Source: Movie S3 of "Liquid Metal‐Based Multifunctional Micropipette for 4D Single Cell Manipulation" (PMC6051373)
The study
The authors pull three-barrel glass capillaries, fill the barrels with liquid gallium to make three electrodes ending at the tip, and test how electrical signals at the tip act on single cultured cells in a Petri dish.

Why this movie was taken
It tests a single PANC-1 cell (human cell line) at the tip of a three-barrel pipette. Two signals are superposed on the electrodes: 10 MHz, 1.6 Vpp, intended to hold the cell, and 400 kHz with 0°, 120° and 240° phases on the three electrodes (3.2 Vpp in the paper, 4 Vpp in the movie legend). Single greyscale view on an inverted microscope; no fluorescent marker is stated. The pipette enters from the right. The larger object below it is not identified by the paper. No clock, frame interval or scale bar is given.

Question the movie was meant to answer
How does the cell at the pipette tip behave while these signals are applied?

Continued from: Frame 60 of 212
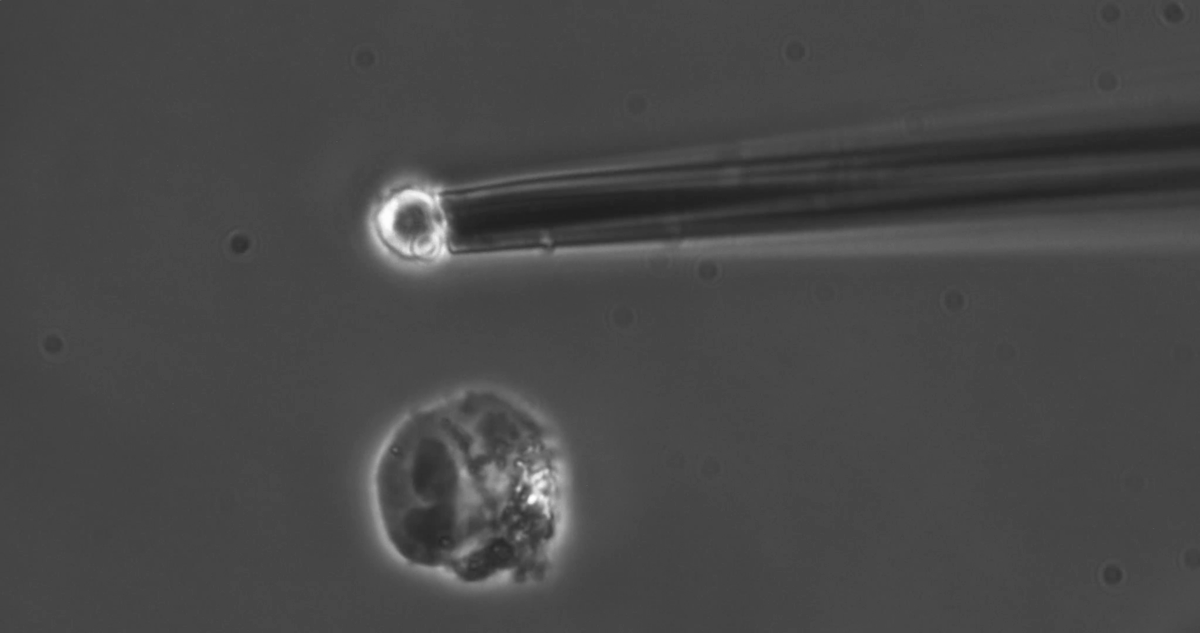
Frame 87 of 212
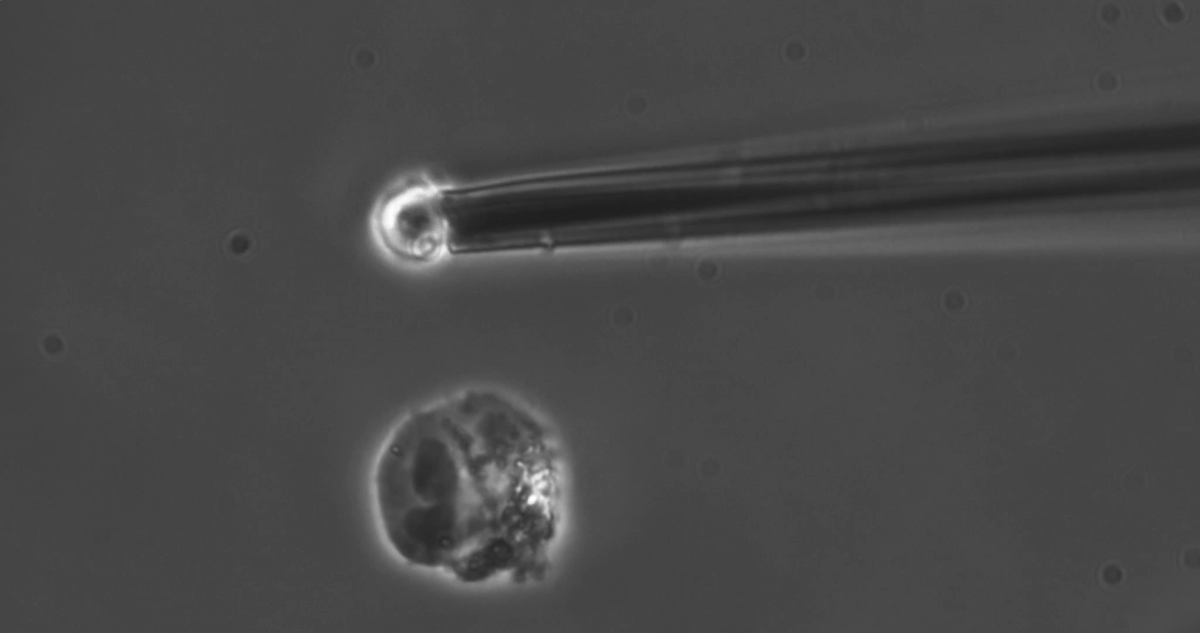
The PANC-1 cell keeps turning on the tip but far more slowly. A pale margin and thin contour on its free side creep onto the upper edge, moving only about 55° around the outline in 27 frames; on the previous turn the same stretch took about nine. The pace is slowest at first and quickens after about frame 80. The wisps on the upper rim slide toward the glass along with this margin, so the surface as a whole is moving and local swelling is a poorer explanation. The bright rim thins on the lower side into a crescent on the upper, free side.

The ring beside the glass stays in place almost throughout, although the outline passes by, so it again fails as a marker of turning. The same part of the outline passed here without such a delay one turn earlier. A temporary catch or greater friction on the glass could resist a steady 400 kHz torque, although a weaker signal would look the same.

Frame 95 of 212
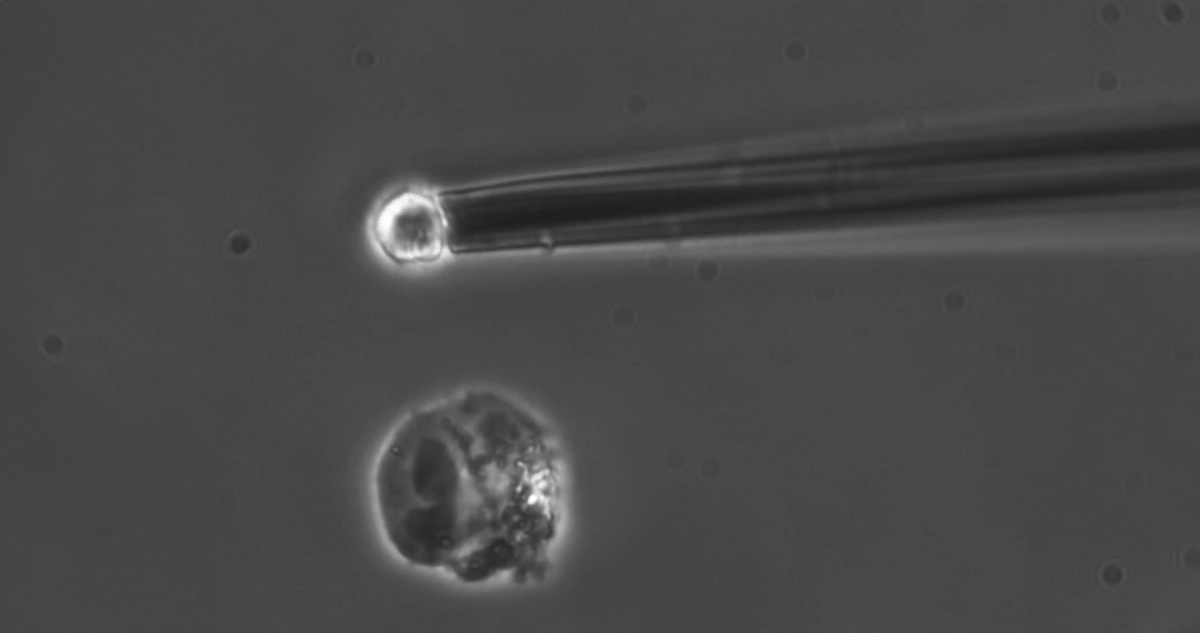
The PANC-1 cell regains its faster pace and turns onto a new face within eight frames, still seated on the tip. The last wisps slide along the upper edge to the glass and vanish there, while on the lower edge fresh surface emerges beside the glass. The ring flattens into a dark-centred spot, then by frame 94 breaks up into granules, leaving a streaked lower side with a low lobe and thin dark contour. The pale margin on the free side narrows.

The same order, ring to spot to streaks, ran between about frames 39 and 46, so the cell has come round to this face again after about 50 frames, compared with 35 for the turn before. The slow passage accounts for the extra time. Surface leaving at one side of the glass as more appears at the other fits a continuing clockwise spin in this view.

The release may mean that a sticky or protruding patch had caught on the tip until the 400 kHz torque carried it past. A varying drive remains possible.

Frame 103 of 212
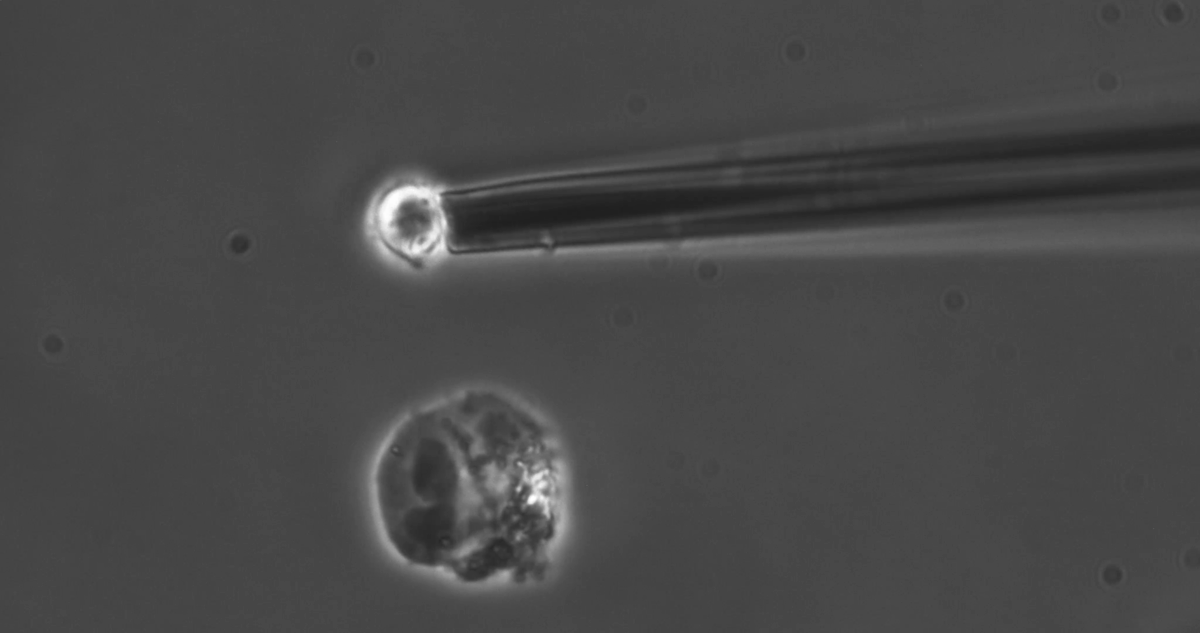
The PANC-1 cell keeps spinning on the tip, and this is the clearest repeat yet of an earlier sequence. The streaked lower lobe slides away from the glass, and by frame 100 the dark knob follows it out along the lower edge, for the third time. A dark spot sharpens in the upper part of the centre, and a ring shows beside the glass by frame 102. Frames 49 to 53 ran in the same order, so this turn took about 50 frames against 35 for the first. Forward replay favours one-way turning over rocking, and the slow passage before frame 87 accounts for the longer turn.

The thin contour now stands clear of the bright body and ends in the knob, as the edge of a membrane fold or clear bleb might when seen side-on. Contour and knob return together, which suggests a lasting structure carried round by the cell, probably under the 400 kHz torque, rather than a new bleb each time.

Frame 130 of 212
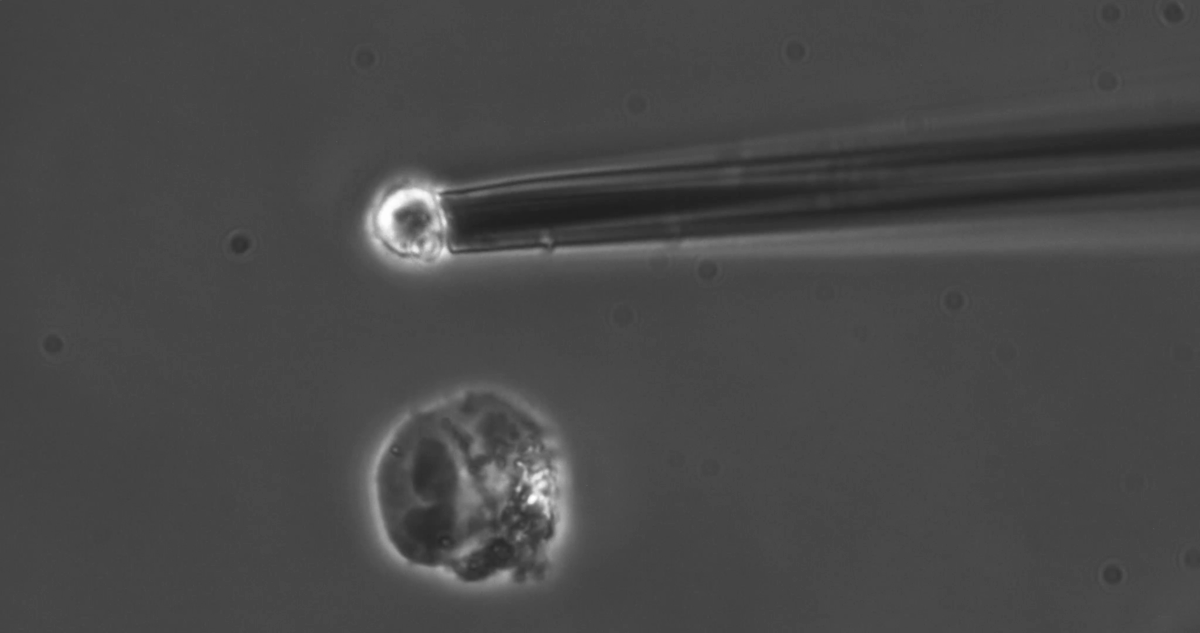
The PANC-1 cell keeps spinning on the tip and passes without delay through the part of the turn where it slowed before. By frame 107 the loose contour and knob have gone, leaving a compact body with an even bright rim and a blunt corner facing away from the pipette, much as at frame 56. That corner's margin then moves onto the upper edge, the upper rim roughens, and the wisps slide along it to the glass between about frames 114 and 123. By frame 130 small rounded features form a low lobe beside the glass.

The stretch that took 27 frames on the last turn took about ten here, as it did on the first turn. This weakens the idea of a hold that recurs at one orientation; contact with the glass, or the drive, probably varies between turns. The ordered return of contour and wisps favours lasting surface structures, perhaps blebs or folds, carried round by one-way turning. The 400 kHz torque remains the likely driver, still untested by a field-off comparison.

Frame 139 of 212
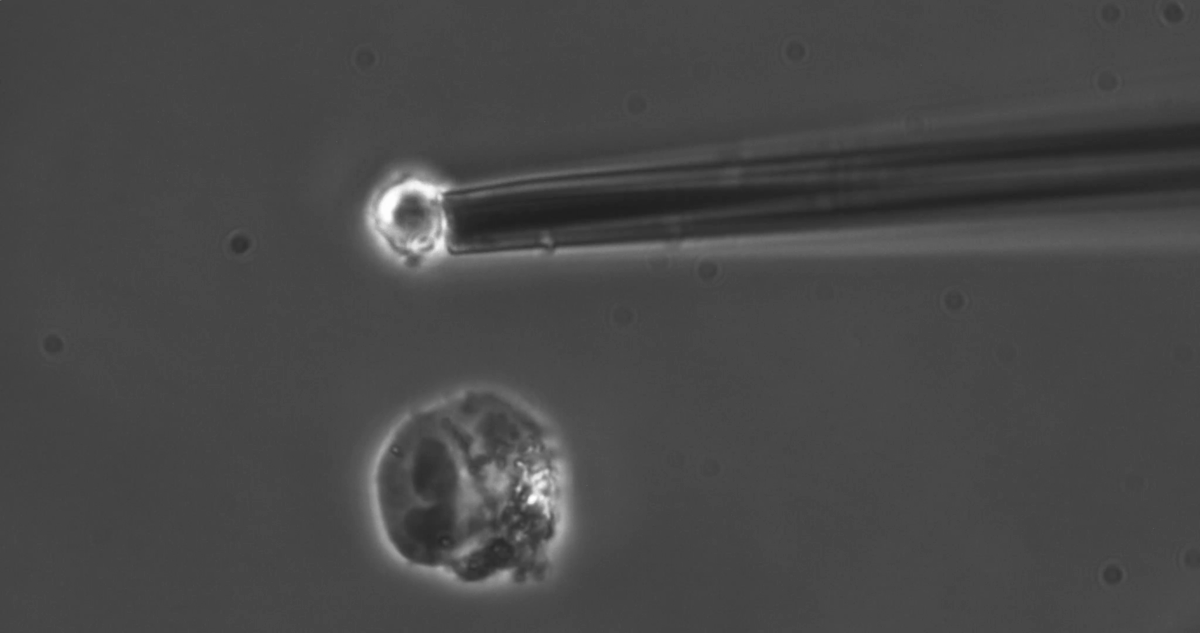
The PANC-1 cell keeps spinning on the tip and brings the dark knob out along its free lower side for the fourth time. The cluster beside the glass resolves into one ring, which by frames 135 and 136 sits in an angular bulge bounded by a thin contour. From frame 136 the knob emerges beside the glass and slides along the edge toward the free side, about 20° in the last three frames, while the ring breaks up into bright streaks. The dark centre shrinks, and the bright body sits slightly higher against the tip.

The knob passes this point about 36 frames after its last appearance near frame 102, close to the first turn's pace. It now stands out more sharply and lies less flush with the contour than before. The axis may have tilted slightly, or the structure may have changed shape as a flexible fold would. A new bleb or fresh debris could look the same once, but a fourth return at the same place in the sequence favours a lasting structure.

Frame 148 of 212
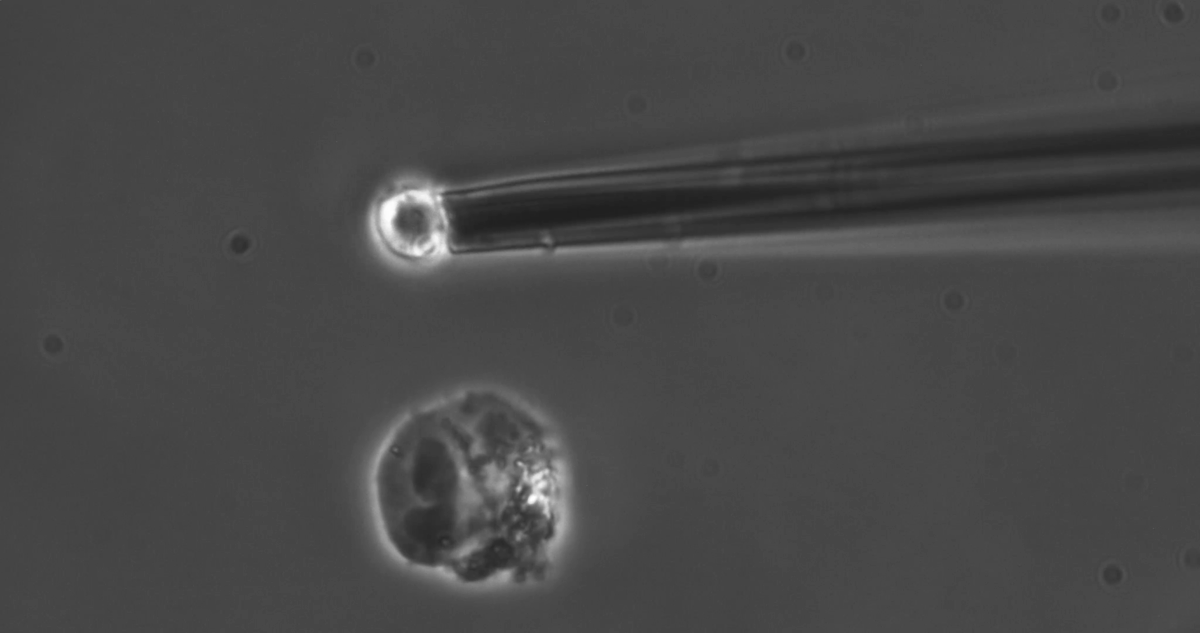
The PANC-1 cell keeps spinning on the tip, carrying the dark knob along its lower edge and out of profile. The knob moves further toward the free side, shrinks and fades by about frame 142, leaving a compact, even-rimmed body at frame 143. A ring then forms beside the glass by frame 147 and is clear at frame 148, with a pale contour along the free side. The compact face was last seen at about frame 107, so this turn took roughly 36 frames.

The knob's travel before it fades fits a surface structure swept round by the cell; a bleb retracting in place would not move along the edge. Its loss partway round suggests that the spin axis is not quite along the line of sight, so the knob leaves the focal plane.

The bright body also drops back lower against the tip, as a lopsided cell would when spinning off-centre. The 400 kHz torque remains the likely but untested driver.

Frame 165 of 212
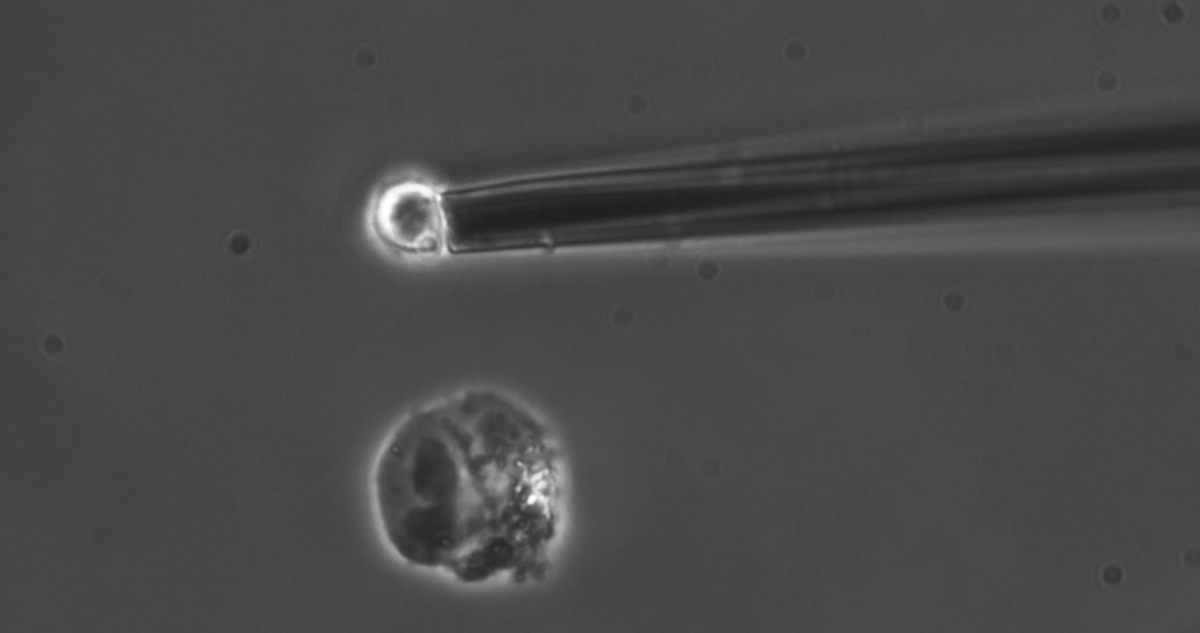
The PANC-1 cell spins through most of another turn on the tip, replaying the last sequence in order with no obvious slowing. The upper rim roughens and the dark centre becomes mottled by frames 151 to 154. The wisps then slide along the upper edge toward the glass at about 5° per frame, while a ring stands out beside the glass by frame 157. By frame 162 the wisps are gone and the ring has broken into streaks. At frame 165 a small ring sits in an angular bulge bounded by a thin contour, while the bright body has moved higher against the tip.

That last face appeared near frames 98 and 135, so recent turns took about 36 and then 30 frames, faster than the 50 before. Such regularity favours a nearly steady balance between torque and drag from turn to turn, probably with less catching on the glass. Fresh blebbing would hardly repeat this order. The body's rise and fall each turn fits a lopsided cell spinning off-centre. The dark knob should reappear within a few frames if it is a lasting structure.

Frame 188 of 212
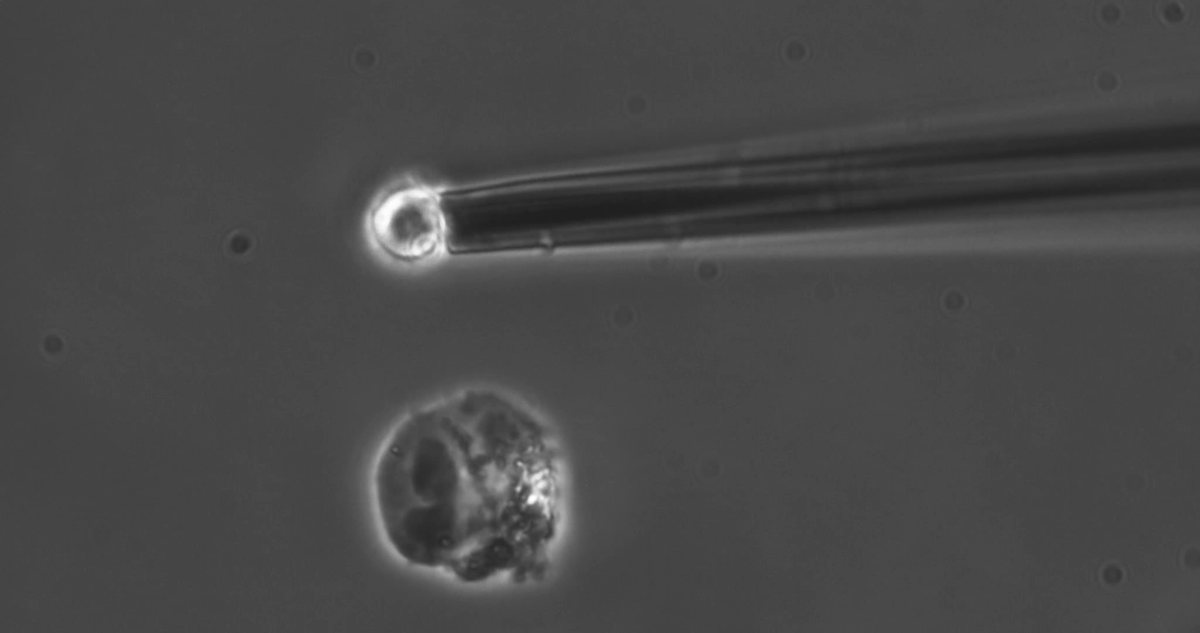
The PANC-1 cell completes about one more turn on the tip, and the dark knob returns as predicted. It comes out beside the glass at about frame 167 and slides along the lower edge toward the free side, some 6° per frame, passing the same point about 31 frames after its previous pass. By frame 173 it trails as a thin dark streak, and by frame 177 it has left the profile. A bleb retracting and regrowing would be unlikely to match the turn so closely, so this is probably a lasting membrane fold or attached fragment. Its change from knob to streak could reflect a new viewing angle or a flexible flap bending in the medium.

The cell then shows its familiar sequence: a ring beside the glass by frame 180, and wisps moving along the upper rim to the glass at frames 184 to 188, as at frame 157. The bright body drops lower again, fitting an off-centre spin. Turns of about 30 frames suggest that torque and drag are now nearly balanced, with the 400 kHz field still the likely but untested driver.

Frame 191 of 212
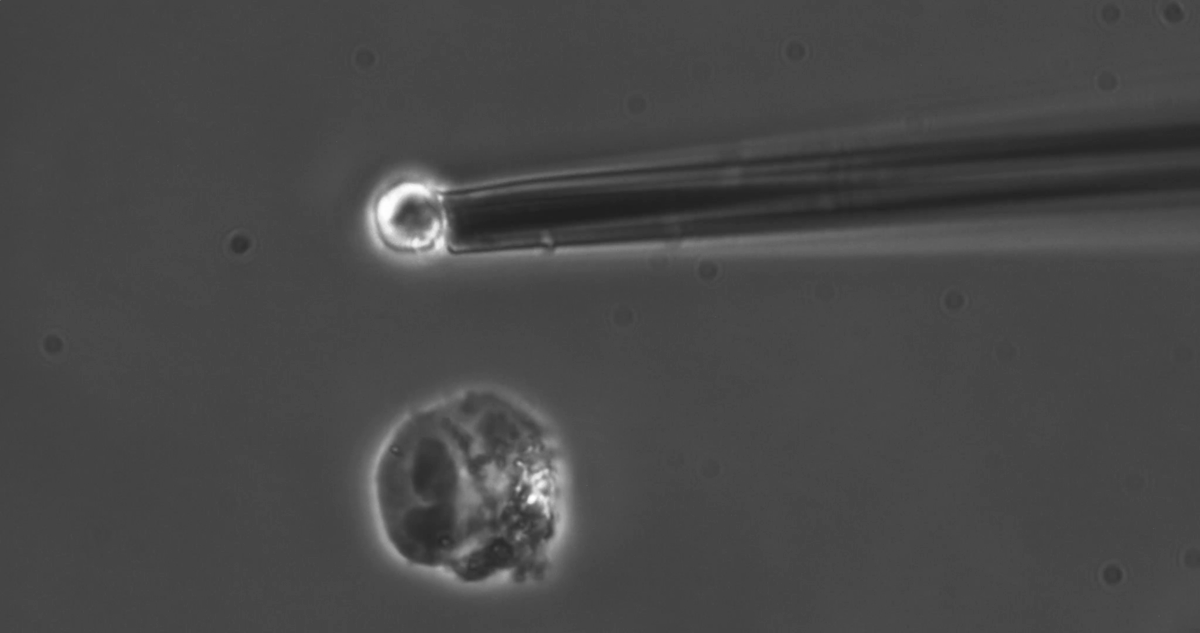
The PANC-1 cell turns quickly through a familiar step while staying on the tip: within three frames the ring-and-wisps face gives way to the streaked one. At frame 189 the wisps have reached the glass on the upper side and are weakening, and the ring is losing its outline. By frame 190 the wisps are gone and only short streaks remain on the lower side. At frame 191 the bright body sits higher against the unmoved pipette, with a thin contour standing clear of its lower and free edges.

The cell passed this stage at about frame 162, some 28 to 29 frames ago, so the turn rate is holding. Within each turn, however, this step is faster than the several frames spent with wisps in view, so torque and drag balance only from turn to turn. A lopsided body or uneven contact with the glass would vary the drag as the cell spins, even under a constant 400 kHz torque. The jump of the body fits a bulge or fold clearing the glass at this point. The lifted contour is probably a clear membrane fold or bleb seen in profile.

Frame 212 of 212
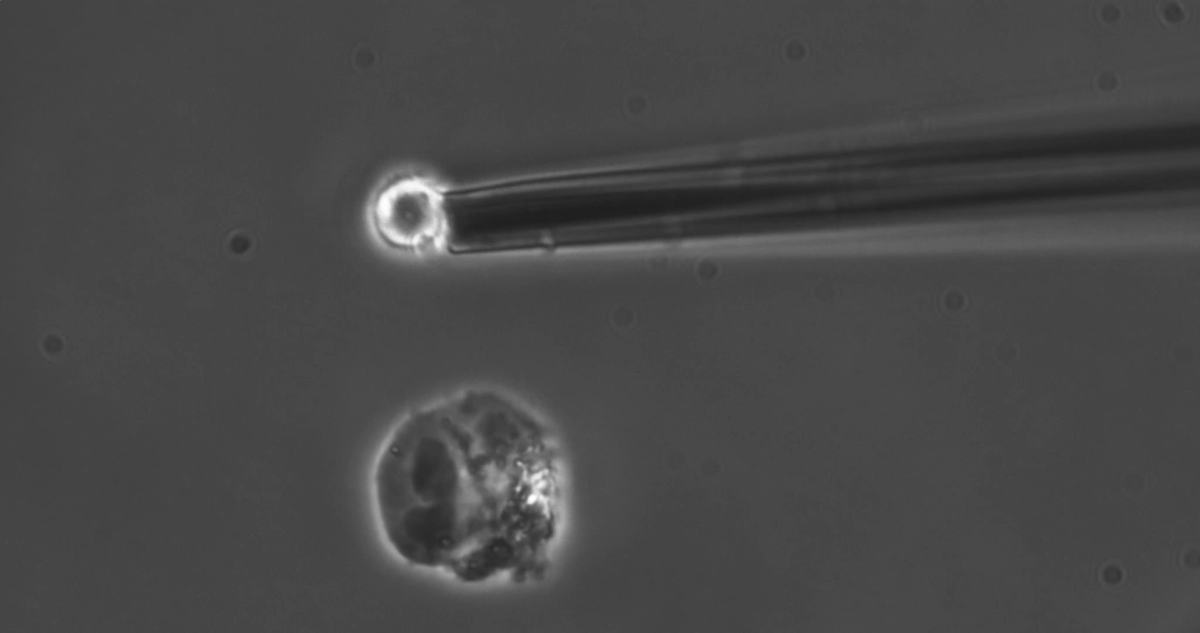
The PANC-1 cell finishes about one more turn on the tip, and the dark knob makes its sixth pass. A small bulge forms beside the glass at frame 195; the knob then slides along the lower edge toward the free side, about 45° between frames 196 and 203, trails as a thin streak and is gone by about frame 206. The compact, even-rimmed face follows at frames 206 to 209, and bright texture gathers beside the glass by frame 212.

The knob passes the same point about 28 frames after its previous pass, the shortest turn so far. Six passes in the same order, each moving along the edge in the same direction, make a lasting fold or attached fragment more likely than repeated blebbing. The cell thus stays seated and spins one way, clockwise in this view, to the end; its overall size hardly changes, so there is no visible swelling or breakdown. That fits 10 MHz holding plus a 400 kHz torque, but with no field-off period, adhesion could share the holding and neither signal's role is isolated.

